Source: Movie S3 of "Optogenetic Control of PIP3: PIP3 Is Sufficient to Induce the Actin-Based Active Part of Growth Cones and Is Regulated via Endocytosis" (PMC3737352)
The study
The authors image the signalling lipid PIP3 in cultured mouse embryonic hippocampal neurons, and build a blue-light switch for PI3K, the enzyme that makes PIP3, to test what local PIP3 does. In these cultures a neuron first bears several short neurites; later one becomes the axon.

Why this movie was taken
It is part of the description of endogenous PIP3, without the light switch. One neuron co-expresses two markers, shown side by side. Left, AktPH-mCherry in pseudo-colour (no colour scale given; warm colours presumably mean brighter): this domain binds PIP3 at the plasma membrane, but unbound probe also lies in the cytoplasm. Right, K381-EGFP in green: a truncated kinesin used as an early axonal marker. Numbers 1, 3 and 4 label neurites. Images were taken every 5 min; the printed clock runs from 0 to 100 min. No scale bar is visible. Some bright spots may be debris.

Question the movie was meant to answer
How do the AktPH and K381 signals in each neurite change over time, and how do they relate to each other and to neurite growth?

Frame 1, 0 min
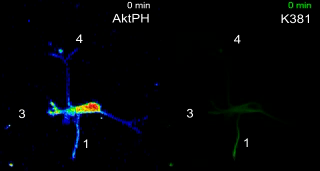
This young hippocampal neuron has put out several neurites and is probably still deciding which will become its axon. PI3K makes PIP3 at the plasma membrane, where the lipid recruits PH-domain proteins such as Akt; in other work this signalling promotes actin-driven protrusion and microtubule stabilisation at growth cones. AktPH reports that recruitment, but unbound probe also fills the cytoplasm, so thick regions look bright regardless of PIP3. K381, a motor without its cargo-binding tail, walks toward microtubule plus ends; in other studies such motors collect in the tips of one or a few neurites, shifting among them before settling in the future axon (PMC4805541). The movie asks whether PIP3 and this motor preference rise together, and whether growth follows.

At the start the two markers disagree. K381 favours neurite 1, which is unbranched and strongest toward its tip, so its microtubules are probably the most attractive track for now. AktPH is instead highest among the neurites in the forked end of short neurite 3, brighter than the shaft behind it, which fits local PIP3 enrichment, though a thick growth cone could contribute. The soma's stronger signal is probably mostly volume. Long, thin neurite 4 carries little of either marker apart from one compact spot beside its fork, bright in AktPH and faint in K381, so length alone predicts neither signal.

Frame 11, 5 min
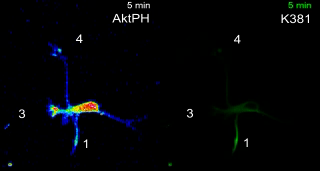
PIP3 signalling probably intensifies at the end of neurite 3, where AktPH climbs from intermediate to nearly soma level while the thin fork draws together into a compact, broad tip. Contraction could also pile up cytoplasmic probe, and the soma brightens slightly too. K381 stays faint there, however, so neither general thickening nor motor arrival readily explains the whole rise.

In neurite 1 both markers now peak in a slight swelling behind the tip, while the tip itself thins and seems to pull back a little. Because AktPH and K381 rise together there, extra local volume is a simpler reading than new PIP3; K381 still favours this neurite, but its accumulation has not brought growth.

Neurite 4 loses one arm of its terminal fork, probably by retraction, and the remaining arm ends in a small, irregular growth cone. Such pruning within minutes suggests its tip is still exploring, with little of either marker in the shaft.

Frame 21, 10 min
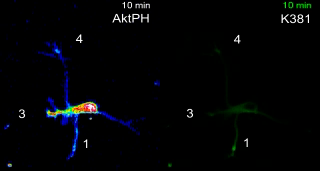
Neurite 1 is losing its lead. K381 thins out along its shaft and is left mainly in one bead behind a small, spread tip, so some motor has probably left or fewer motors are entering. AktPH also fades from the earlier swelling, which supports reading that peak as transient local volume. Yet the tip creeps outward, regaining roughly what it lost, so this small advance accompanies a fall in both signals.

Neurite 3 keeps strong AktPH but remodels rather than lengthens: its broad end narrows into a slim process, with signal now high along the shaft as well, and a faint side process projects near its end. High signal in a thinner process favours PIP3 over thickness, although the soma brightens too, so probe redistribution remains possible. A faint K381 spot now appears at its tip, perhaps early motor arrival after AktPH.

Neurite 4 sends out a thin new side branch with little AktPH, and K381 at its tip rises slightly, consistent with continued exploration.

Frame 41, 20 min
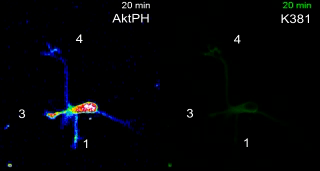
Neurite 1 now gives up its motor preference as it retracts. At 15 min its tip has drawn back a little and a bead behind it still holds K381. By 20 min the neurite is clearly shorter and K381 is nearly gone, while the soma and neurite 4 keep theirs, so general bleaching is unlikely. The motor probably lost its stable microtubule track or was swept back. AktPH flares in that bead at 15 min while K381 does not rise, then falls to moderate levels. Retraction could have packed probe there, but brief PIP3 production is possible; either way, it did not protect the neurite.

Neurite 4 gains both markers modestly in its branched tip, where the arms have become a compact, irregular growth cone, so K381 may be switching to it.

Neurite 3 withdraws most of its side process. Its AktPH peak first sits farther back, then in a swollen tip ahead of a thinner shaft, without lengthening. K381 there remains faint, so the earlier hint of motor arrival has not developed.

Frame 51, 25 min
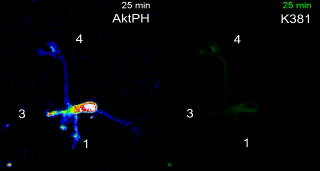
Neurite 4 is becoming the motor's preferred destination. K381 gathers into two small foci, one in each arm of its terminal fork, while the soma dims a little, so the gain is not general brightening. This fits plus-end-directed motors delivered along a more favourable microtubule track. AktPH also peaks in the upper arm, where K381 is strongest, but this arm is compacting, so local thickness could raise both. The other arm broadens and reaches slightly outward, a modest advance.

Neurite 1 has almost no K381 left, yet AktPH still marks a knot behind its thin tip and its length holds roughly steady. Neurite 3 narrows at its swollen end and loses the faint leading edge; AktPH remains high there without clear K381 arrival or growth.

Between these two, a short, diffuse protrusion from the cell body now ends in a discrete AktPH spot with no matching K381. It may be a brief PIP3-rich protrusion, or membrane and probe bunched by contraction.

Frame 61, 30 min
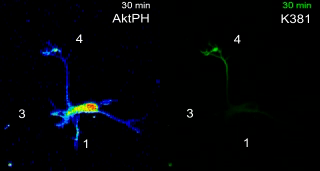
Neurite 4 takes a clear lead in motor accumulation: K381 brightens sharply through its terminal arms and distal shaft, nearly threefold on the display scale, while the soma dims and neurites 1 and 3 stay nearly empty. The fine branches look crisper and a fixed debris spot dims, so the focal plane probably shifted toward the substrate, but this would not easily explain such selectivity. Motors are probably being delivered along a favoured microtubule track. AktPH rises in the same tip, strongest at the K381 focus, even as it falls in the soma. This fits local PIP3 enrichment, though compaction could contribute. The tip has not advanced; its outer arm draws in slightly, so both signals rise before any growth.

Neurite 3 loses its intense AktPH and its tip pulls back slightly. PIP3 may have dropped, or the packed probe has spread out; because the soma dims too, the focus shift may account for part of the loss. The neighbouring protrusion between neurites 1 and 3 loses its discrete AktPH spot but persists as a slender process, so only the spot was transient. Elsewhere, a short process appears at the opposite end of the soma, and the unnumbered neurite now shows a forked tip.

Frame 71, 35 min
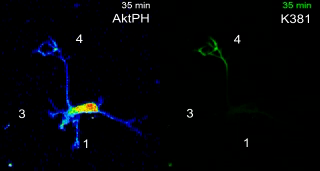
Neurite 4 now converts its loaded tip into outgrowth. The compact terminal arms open into slender branches, with the outer and upper arms both reaching beyond their 30 min positions, while the shaft barely changes. K381 spreads from its focus into these branches and dims in the proximal shaft and soma, consistent with motors following microtubules into the new arms. AktPH also spreads, leaving a weaker peak at the branch point. Unpacking of a thick tip could dilute both, so PIP3 need not have fallen. The order, signals rising first and the tip expanding 5 min later, fits PIP3 or microtubule delivery promoting growth but does not prove it.

The protrusion at the cell body between neurites 1 and 3 becomes the AktPH-rich site on this side: it thickens and brightens toward its end without K381, at the same place as the 25 min spot. PIP3-linked activity may therefore recur at one site, while neurite 3 itself stays thin and dim. Neurite 1 loses shaft AktPH and spreads a small growth cone without clear lengthening. The short process opposite pulls back to a stub, showing how transient unsupported protrusions can be.

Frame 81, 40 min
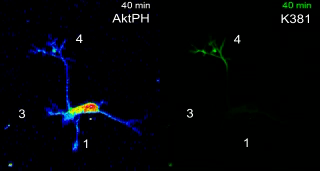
Neurite 4 continues to build its terminal arbor, so the growth seen at 35 min is sustained. Its outer arm reaches farther from the soma, a new slender branch rises beside the upper arm, and the small side branch at the bend lengthens. K381 enters the new upper branch as well as the outer arm, so motor-accessible microtubules probably follow close behind the protrusion. AktPH and K381 still share compact spots in the upper and outer arms, but the fine extending branches carry only modest AktPH. Growth is therefore not restricted to the brightest AktPH sites, and thickness may contribute to the shared spots.

The AktPH-rich protrusion between neurites 1 and 3 collapses into a broad stump at the cell body, so an AktPH enrichment without K381 again failed to secure outgrowth. Neurite 3 brightens slightly and frays at the end. Neurite 1 gathers its spread tip into a compact, AktPH-brighter bulb with at most a slight advance and no visible K381; the soma brightens too, so bulk probe may explain part of this rise.

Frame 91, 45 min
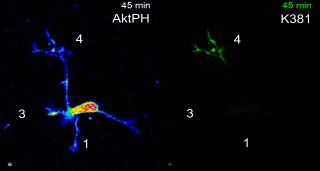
Neurite 4 now grows selectively. An upper arm reaches as a slender process well beyond the arbor's 40 min limit, while only a knot remains where the other branch stood and the outer arm draws in slightly and forks. At 5 min sampling the long arm could be the old upper arm extending or the newer branch swung across. K381 lines the extended arm and both tines of the fork, so motor-accessible microtubules probably reach them. Yet K381 also fills the knot, so motor entry does not guarantee a branch's survival. AktPH stays modest in the longest arm and is brighter in a compact focus behind it, again separating peak signal from extension. That focus has held its place while the arms around it were rebuilt, so it may be an anchored knot of membrane rather than an active signalling site.

The mid-shaft of neurite 4 sprouts a short side process with an AktPH spot at its base and no visible K381. In sensory axons, PIP3 microdomains mark sites of actin patches that precede filopodia (PMC8497901); here both appear together, so the order is unresolved.

Neurite 3 regains intense AktPH in a compact lower tip without K381 or clear lengthening, far more than the slight soma brightening explains. Neurite 1 re-spreads its bulb without advancing, and the soma's opposite stub is gone.

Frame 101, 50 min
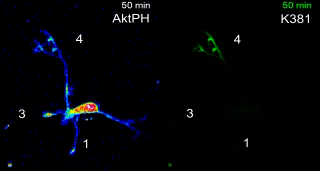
Neurite 4 pauses its outgrowth and reorganises the terminal arbor. The upper arm straightens at its base and bends at its tip without clear net lengthening, while the outer arm draws in slightly and bunches. K381 condenses into compact foci along these arms, each with matching AktPH, so local thickness or accumulated cargo-free motor could explain much of this overlap.

Mid-shaft, the earlier side process is gone. A brighter AktPH patch now sits closer to the soma, beside a faint, frayed protrusion on the opposite side and without K381. This is probably a fresh site of PIP3-linked actin protrusion, because spontaneous actin waves at this stage travel almost only outward (PMC4805541). A backward shift of the old patch is still possible: in the same study, a mid-neurite protrusion raised by light-activated PI3K moved toward the soma.

Neurite 3 loses its upper process, but its lower tip becomes AktPH-richer and advances modestly. Neurite 1 narrows into a slim, AktPH-brighter tip and also edges outward. Neither gains visible K381, so small advances can accompany AktPH without this motor, although the soma also brightens slightly.

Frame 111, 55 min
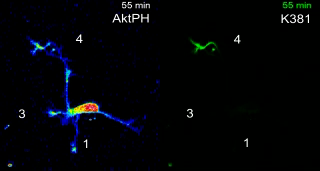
Neurite 4 abandons its upper growth direction and concentrates on the outer one. The upper arm loses its outward end and appears to fold across to the outer arm, whose tip now reaches farther from the soma. K381 marks one sinuous line across this bridge into the outer fork and fades from the arm's base. The arm probably lost adhesion and bent its microtubules, though crossing branches could look fused. The compact focus near the branch point stays in place, now off this line, which supports an anchored remnant. AktPH now peaks at the outer arm's fork, also rich in K381, so PIP3 and crowding remain hard to separate.

Along neurite 4's shaft, the AktPH patch and its frayed side protrusion reappear about half a soma length farther out, still without K381. This outward shift fits an actin wave, a growth-cone-like bulge that in other hippocampal neurons travels from soma to tip (PMC4805541), here probably with PI3K activity. A new patch replacing the old is possible at 5 min sampling.

Neurite 3 loses much of its AktPH as its tip pulls back, reversing its advance. Neurite 1 bunches into a compact bulb and stops advancing. Neither gains visible K381.

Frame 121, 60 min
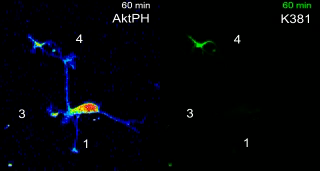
Along neurite 4, the AktPH patch and its frayed protrusion move outward again by a similar step, reaching the bend while the shaft behind them thins and dims. Repeated travel in the same direction favours an actin wave carrying PI3K activity over unrelated new patches, although 5 min sampling cannot prove continuity. The patch now fans out into a broad, growth-cone-like veil with lower peak AktPH, so its probe may simply have spread. K381 stays absent there, so the protrusion does not depend on visible accumulation of this motor.

Ahead of the patch, neurite 4's tip simplifies. The lower tine of the outer fork shrinks, while the other straightens and edges outward. K381 concentrates at their junction and along the surviving tine, with AktPH peaking at the same junction. The wave has not reached this tip, so it cannot explain the slight advance.

Neurite 3 compacts into an AktPH-rich bulb beside a faint new process. Neurite 1 flattens its bulb into a small growth cone as AktPH falls. Neither clearly lengthens or gains K381.

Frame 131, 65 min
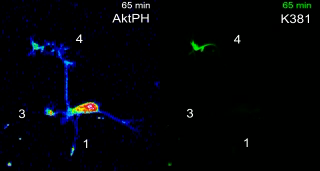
The travelling AktPH patch on neurite 4 passes the bend. The segment just beyond it brightens and frays into fine protrusions, while the veil at the bend shrinks to a short side process. This third outward step further supports an actin wave carrying PI3K activity, though the new site is diffuse and AktPH remains at the bend. K381 still does not mark the wave.

Ahead of it, neurite 4's tip contracts. The outer tine pulls back and thickens into a broad, compact growth cone with short arms, where K381 concentrates. AktPH spreads across this cone with a lower peak, so motor crowding persists without matching AktPH gain or growth.

Neurite 3 folds its faint process away, and its bulb shifts slightly outward as AktPH climbs. Neurite 1 narrows its flat growth cone into a slim, AktPH-richer tip that edges forward, as at 50 min. The soma brightens modestly, but narrowing with a strong local rise favours PIP3 in neurite 1. Neither gains K381.

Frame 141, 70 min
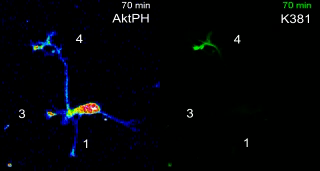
The travelling PIP3-linked patch has probably reached neurite 4's terminal arbor. The veil at the bend is gone and the frayed segment beyond it thins, while farther out a stout new branch rises with AktPH peaking at its base. This fits an actin wave delivering protrusive material, though a locally started branch is possible at this sampling. Unlike the earlier shaft protrusions, this branch contains K381, so motor-accessible microtubules probably entered it within 5 min. K381 also extends farther back along the curved shaft.

The tip itself does not advance. It drops its short arms and condenses, and AktPH climbs sharply there without a matching K381 gain. Local PIP3 could explain this, but compaction and the brighter soma and proximal shaft make probe redistribution a real alternative. In other cultures an incoming actin wave makes the growth cone pull back to meet it (PMC5741660), which would also fit this contraction.

Neurite 3 narrows its AktPH-rich bulb and draws its leading edge back slightly. Neurite 1 flares into a small growth cone as AktPH falls, without clear lengthening, repeating its narrow-then-spread alternation. Neurite 3 gains no K381, and neurite 1 shows only a barely detectable trace at its tip.

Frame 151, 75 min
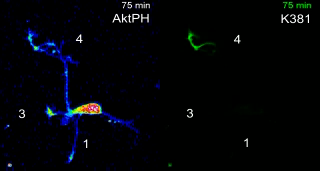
Neurite 4 turns its loaded tip into a new burst of outgrowth. The compact growth cone opens, and a process about two-thirds of a soma length long rises from it at a sharp angle. K381 lines this process and gathers near its end, so motor-accessible microtubules probably entered within 5 min. AktPH falls at the old tip, now a bend, and spreads moderately along the extension. As at 30-35 min, signal built up before growth. Contraction and then outgrowth around the patch's apparent arrival could follow an actin wave, but reports differ: one ties wave arrival to growth spurts (PMC4805541), while another finds a transient retraction and no lasting boost (PMC5741660). Unpacking of a thick tip could also explain the AktPH fall.

The stout branch is gone despite its K381, so its material may have been absorbed into the shaft. Thin side processes without K381 sprout near the bend, behind the likely wave front.

Neurite 1 narrows into an AktPH-rich tip and clearly lengthens, with only a trace of K381. It has regrown steadily since 30 min, by nearly half a soma length, and now slightly exceeds its starting length, so strong motor accumulation is not required for growth on this scale. Neurite 3 spreads its bulb sideways as AktPH drops.

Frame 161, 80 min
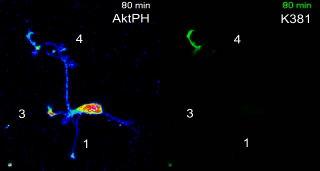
Neurite 4 consolidates its new outgrowth rather than extending it. The process that rose at 75 min keeps about the same length, while its frayed end tightens into a smooth hook. K381 brightens along this hook and nearly disappears from the curved shaft behind it, so motors have probably moved forward onto the newest microtubules, with few arriving from behind. The hook suggests microtubules bending against a stalled leading edge. AktPH stays modest there and still peaks at the old tip, now the bend, where a small side protrusion carries K381.

Behind this, AktPH fades along the curved shaft, and the long, thin side processes give way to short, ruffled tufts, one with an AktPH spot and none with clear K381. A second actin wave could produce these, but so could local remodelling.

The cell body has shifted since 70 min toward the unnumbered neurite, by more than a tenth of its length, while the base of neurite 4 stays in place and the link between them thins. This is probably a change in tension among the neurites.

Neurite 1 pulls back into a compact bulb, reversing its latest advance. Neurite 3 regains intense AktPH as its spread end narrows, without growth or K381; the soma does not brighten noticeably, which favours local PIP3 or compaction over general probe change.

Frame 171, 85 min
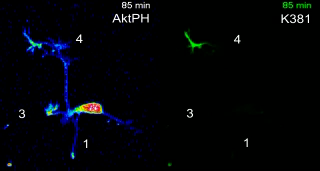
Neurite 4 releases its hooked tip and opens its distal end into a broader growth cone. The hook straightens into a tapered process with little clear net lengthening, as expected if bent microtubules sprang straight once the leading edge yielded. At the old bend, short processes fan out. AktPH spreads over this wider region, and K381 now peaks there and enters the bases of the new processes. Because AktPH does not dilute as the region spreads, local PIP3 is plausible, though thickness may contribute. K381 also reappears faintly along the curved shaft, suggesting resupply or backward redistribution.

Behind the tip, the tuft nearest the soma shrinks to a thin process while the one farther out frays more widely without clear K381. This fits a second outward actin wave, but separate remodelling remains possible.

Neurite 3 splays its narrow end into several fingers as peak AktPH falls, and neurite 1 narrows into a slim, AktPH-rich tip without advancing. Neurite 3 gains no visible K381 and neurite 1 only a trace at its tip, while the soma's AktPH stays nearly unchanged.

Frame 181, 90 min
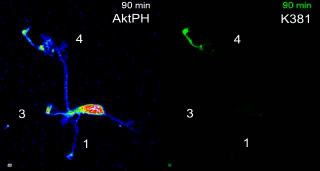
Neurite 4 reloads its tip. The fan at the old bend collapses, the bend smooths into a slim curve, and a compact bulb forms at the end of the tapered process, where K381 and AktPH now both peak. Motors have probably run on to the newest plus ends, although bunching could concentrate both markers. The bulk of the tip draws in slightly rather than advancing, with only a thin process left ahead of the bulb. Similar loading preceded outgrowth at 35 and 75 min, so this may be another pause before growth.

Behind the bulb, the frayed tuft expands into a broad, ruffled veil nearer the tip, strengthening the case for a second outward actin wave. K381 remains very faint in the veil. AktPH forms a separate peak at its leading side, where the K381-rich segment begins, so PIP3 and local thickness are hard to separate there.

Neurite 3 gathers its fingers into a narrow, AktPH-rich end, and neurite 1 spreads a small growth cone as AktPH falls. Neither clearly lengthens or gains K381.

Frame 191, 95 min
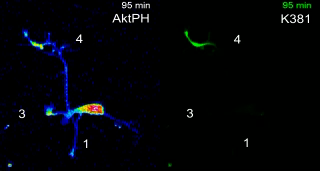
Neurite 4 does not convert its loaded tip into growth this time. The terminal bulb slims and loses AktPH, while its end stays at about the same distance or draws in slightly, so the loading at 90 min was not enough for outgrowth within 5 min. K381 shifts from the bulb into the curved segment behind it and reaches farther back along the shaft, suggesting backward redistribution, new motors arriving from the soma side, or both.

Just behind the tip, the broad veil collapses into thin side processes with at most faint K381. The AktPH peak at its leading side lengthens and moves outward, as expected if the second actin wave is entering the final segment. K381 also rises there, however, so merged veil material and thickness could explain part of this peak.

Neurite 3 spreads its end sideways as AktPH falls. Neurite 1 narrows but pulls back slightly without a clear AktPH gain, so narrowing does not always bring advance. Neither gains K381. The soma dims slightly.

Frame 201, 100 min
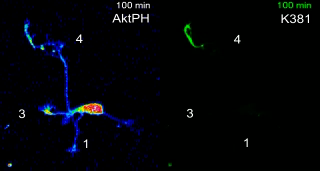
Neurite 4 resumes outgrowth, so the loading at 90 min preceded growth after about 10 min rather than failing. Its tip advances by roughly a third of a soma length. K381 leaves the curved shaft and fills the final segment, splitting into a small loop at the end, so motors have probably followed microtubules that splay or curl in the growth cone. AktPH breaks up from its intense peak into a spot left behind and a weaker peak farther out. This fits the second actin wave entering the tip as growth begins, though thinning could dilute the probe.

Neurite 3 fans into fingers and edges outward with stronger AktPH at their base, and neurite 1 spreads a flat growth cone while drawing back slightly. Neither gains K381.

Over 100 min, K381 switched from neurite 1 to neurite 4, which made the largest net gain. Neurite 1 also regrew from 30 to 75 min, by nearly half a soma length, with at most a trace of K381, before drawing back. AktPH fluctuated in all three, so enrichment alone did not predict which neurite would elongate; axon fate itself remains untested here.

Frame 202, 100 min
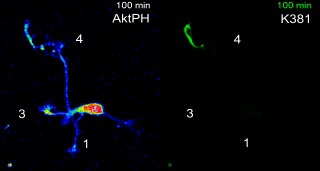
The neuron shows no new behaviour here: the clock still reads 100 min and both markers match the previous frame throughout, so this is almost certainly the same time point held at the end of the movie. The stillness says nothing about whether growth paused, because neurites in this cell remodelled at every earlier 5 min step.

The last recorded state therefore stands. Neurite 4 holds nearly all the visible K381 in its looped final segment, with AktPH in separate spots along it, while neurite 3 keeps strong AktPH at the base of its fingers without visible K381. This contrast supports the view that PIP3-linked activity is shared among neurites while motor-accessible microtubule tracks favour one. Whether neurite 4's latest advance lasts, or K381 switches again, remains unknown.

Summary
PI3K makes PIP3 at the neurite membrane and can promote actin-driven protrusion, while K381 walks along microtubules and reports which tracks kinesin prefers. In this neuron, PIP3-linked activity was shared among neurites, whereas the motor favoured one at a time. At 0 min K381 marked neurite 1. That neurite lost about nine-tenths of it by 20 min while retracting, and neurite 4 gained it, most steeply from 20 to 30 min, with AktPH rising in the same tip. Neurite 4 then expanded its terminal arbor at 35-45 min, pruned the upper arm by 55 min, and lengthened again at 75 and 100 min, with pauses and pullbacks between. It ended about one soma length farther out. AktPH in neurite 3 repeatedly rose and fell without K381, bringing mostly remodelling and a modest late advance. Neurite 1 alternated between compact and spread tips, yet regrew by nearly half a soma length from 30 to 75 min with at most a trace of K381, then drew back by about half of that. Between 50 and 70 min AktPH patches appeared progressively farther along neurite 4, probably carried by an actin wave.

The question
The movie answers this partly. K381 switched from neurite 1 (0 min) to neurite 4 (30 min) and stayed there, the neurite with the largest net growth. AktPH fluctuated in all three. The markers overlapped in neurite 4's tip (30, 55 min), but neurite 3 held strong AktPH without visible K381 (80, 100 min), so AktPH enrichment does not predict motor preference. A second neuron from the same study fits this: K381 settled in one long neurite while AktPH stayed bright in several. Both signals rose before neurite 4 grew (30 to 35 min), yet AktPH peaks often lay behind the extending process, and neurite 1 regrew for 45 min almost without K381, so motor accumulation is not needed for moderate growth. One cell, 5 min sampling and no volume marker leave causality, true PIP3 levels and axon fate unresolved.

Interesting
1. AktPH patches with frayed protrusions moved outward along neurite 4, by roughly half a soma length per 5 min from 50 to 60 min and perhaps again at 80-100 min, largely without K381. Actin waves may carry PI3K activity to the tip. The tip contracted at 65-70 min and grew at 75 min; published work disagrees on whether waves boost growth (PMC4805541) or only cause a transient retraction (PMC5741660). Confidence is moderate for the first wave, low for the second. Test: image F-actin, AktPH and a membrane or volume marker every 10-20 s, then inhibit PI3K or actin assembly.

2. K381 faded from the soma and other neurites as neurite 4's tip brightened. One tip may capture a limited motor pool, reinforcing its lead. Selective tip gain, and a debris spot that kept its K381-channel signal over the movie, argue against bleaching alone; confidence is moderate. Test: photoactivate somatic K381, track where it goes, and locally disrupt microtubules in neurite 4.

3. The cell body shifted toward the unnumbered neurite from about 70 to 95 min, by roughly a sixth of its length, while neurite 4's base stayed in place. That neurite looked shorter late on partly because the soma moved toward it; its faint fork came and went throughout, so true retraction is uncertain. The shift is fairly certain; unequal neurite tension is a guess. Test: sever neurite 4 or the unnumbered neurite and see whether the soma recoils.

